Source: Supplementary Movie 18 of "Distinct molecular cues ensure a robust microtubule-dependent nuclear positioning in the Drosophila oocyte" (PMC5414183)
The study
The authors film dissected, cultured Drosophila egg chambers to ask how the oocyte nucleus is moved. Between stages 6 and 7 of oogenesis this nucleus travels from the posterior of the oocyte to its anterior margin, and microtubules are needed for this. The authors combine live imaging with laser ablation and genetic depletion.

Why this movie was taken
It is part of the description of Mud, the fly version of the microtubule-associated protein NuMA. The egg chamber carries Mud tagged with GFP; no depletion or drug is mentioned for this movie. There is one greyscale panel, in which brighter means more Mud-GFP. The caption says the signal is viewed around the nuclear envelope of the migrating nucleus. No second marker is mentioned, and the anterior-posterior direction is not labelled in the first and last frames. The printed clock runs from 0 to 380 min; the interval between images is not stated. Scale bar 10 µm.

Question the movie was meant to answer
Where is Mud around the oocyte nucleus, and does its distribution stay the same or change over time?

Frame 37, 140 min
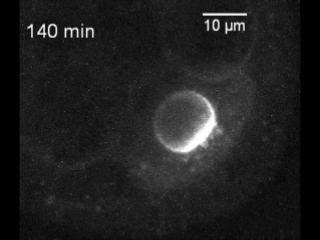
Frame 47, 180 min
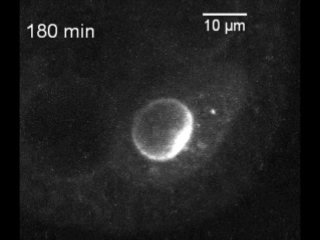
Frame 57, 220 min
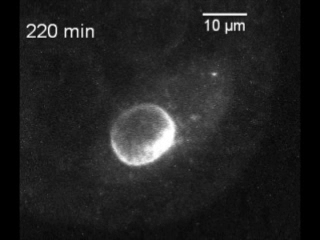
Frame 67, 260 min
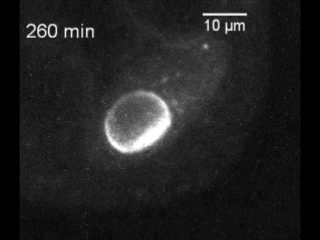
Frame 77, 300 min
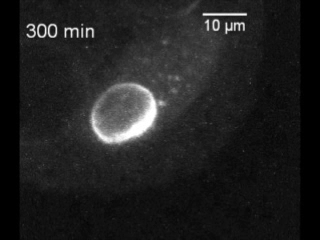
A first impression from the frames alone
Mud builds up on the whole envelope once the nucleus starts sliding, so the cap becomes less exclusive. Seen: the rim opposite the cap is faint and nearly constant to about 120 min, then brightens in steps. By 380 min it is a clear, complete ring at roughly three times its early level above background (estimate from the notes), while cytoplasmic Mud does not rise visibly. Inference: Mud spreads from the cap, or new Mud is recruited as oogenesis proceeds or as microtubules come to surround the nucleus. The study's question is whether the distribution changes. A stable polarity with a changing degree is a more specific answer than 'asymmetric'. Saturation of the cap prevents a true ratio.

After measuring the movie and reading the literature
Mud brightens around one migrating oocyte nucleus
In one fly egg chamber filmed for over six hours, the protein Mud starts as a crescent on the rear of the oocyte nucleus and, from about 140-160 minutes as the nucleus moves and flattens, brightens about 3.6-fold on the opposite rim while the crescent remains.

One egg chamber was measured, and the tests that would identify the cause (a second envelope marker in the same nucleus, unsaturated stacks, cap photobleaching, microtubule removal) could not be run. What follows is a well-supported observation with an untested explanation.

The nucleus begins with a bright Mud crescent on its posterior side, the side marked P for this chamber in Fig. 4b. The movie has 20 time points, one every 20 minutes. The rim opposite the crescent stays 26 +/- 3 grey levels above its surroundings from 0 to 120 min, then climbs to 99 at 380 min, 3.6-fold by the last three points. The first reader's estimate of three times was fair. Cytoplasm around the nucleus stays at 50-58 and the dark corner at 16-19, so the whole display was not turned up.

Did the crescent feed the rim? The crescent is clipped at white, so the degree of polarity cannot be measured. Its clipped area falls to 160 min and then doubles; the lower-bound nuclear total rises from 233 to 368. A net gain fits better than pure spreading, but early exchange is possible.

Several measurements count against a simple reading. The patch just outside the rim rises from 36 to about 50. The nuclear interior rises 3.2-fold above outside, mainly after 280 min, so rim contrast over interior peaks at 320 min and then falls. The rim correlates with nuclear flattening (-0.90) and weakly with centrosome tilt (0.45). Flattening alone is not enough: between 220 and 340 min the axis ratio has no trend, yet the rim rises from 58 to 86. Tilt alone is not enough: similar tilt at 20 and 380 min goes with a 3.7-fold different rim. The centrosome spot does not follow the rim, but is near saturation. In another chamber, the envelope marker Ketel-GFP shows no upward trend to 450 min, with 1.7-fold fluctuation. A depth or shape contribution stays possible.

Repetition is thin: Movie 13 is the same chamber. One different chamber, Fig. 6a-c, shows a fuller ring and brighter interior at 100 min, by eye only.

The source reports and quantifies the asymmetry at stage 6; the passages read, Figs 4-7 and supplement legends do not report a change with time, though two figures display it. The group's 2024 review, in passages read, adds no build-up. Zhao 2012 was unavailable. I rate this real in the pixels, modest and unreported as far as searched; recruitment and any tie to movement or microtubules are inferences.

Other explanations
1) Optical depth, focus or exposure (0.27). For: nurse-cell nuclei drift in and out of focus; interior and adjacent patch brighten. Against: cytoplasm and dark corner steady; the same chamber's centrosome spot does not follow the rim (Spearman -0.18, p=0.46). That spot is near saturation and dips at 200-220 min, so this control is weak.
2) Flattening and folding concentrate membrane (0.14). For: axis ratio 0.97 to 0.76, correlated with rim at -0.90. Against: in the 220-340 min window axis ratio has no trend (-0.31, p=0.50) yet rim rises 58 to 86 (0.88, p=0.008); partial correlation 120-380 min is 0.92 for time and 0.05 for axis ratio. Time is a proxy, so this does not exclude shape.
3) Cap turning out of plane (0.08). For: weak correlation with centrosome tilt (0.45, p=0.049). Against: tilt 60 and 42 degrees at 0-20 min and 43-44 at 340-380 min, rim 30 and 27 versus 86-99. Centrosome is a proxy and indentation shortens its offset.
4) Pure spreading from the cap (0.06). Against: total and clipped area rise; saturation limits this.
5) Culture or stress effect: not testable here.
Ketel control, Movie 14, a different chamber: anterior rim minus outside 83-140 with no upward trend over 0-450 min (-0.40, p=0.18); A/P ratio 0.66-1.18, no trend. It fluctuates 1.7-fold, its brightness drifts strongly, and the last two points fit poorly (ratio up to 2.2).

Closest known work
Nearest, opened by passages: PMC5414183 (source). Same: Mud-GFP, oocyte nucleus, posterior-biased envelope. Left as new: a measured rise of the anterior rim over time, in one chamber. PMC10814754 (2024 review by the same group, opened by passages): repeats the asymmetry of Mud, Asp, Calmodulin and dynein, and cites unpublished work that skittles mutants affect Mud at the envelope after migration; no wild-type build-up in the passages read. Zhao et al. 2012 (recalled as the source's ref. 16) was not found or read and is an unchecked lead that could already contain this. Searches in checks returned nothing nearer.

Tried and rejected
First two segmentations captured cytoplasm or drifted at 320-360 min and were discarded. Two scripts gave no printed output and are not used. Overall gain rise tested with cytoplasm and dark corner: rejected. Cap rotation tested with the centrosome: not favoured, though a weak correlation remains. Flattening tested with a window of stable axis ratio and a partial correlation: not sufficient, not excluded. No cap-to-rim ratio, because the cap is clipped. Nurse-cell envelopes leave focus too often to serve as control. Movies 9, 10 and 1 were viewed only.

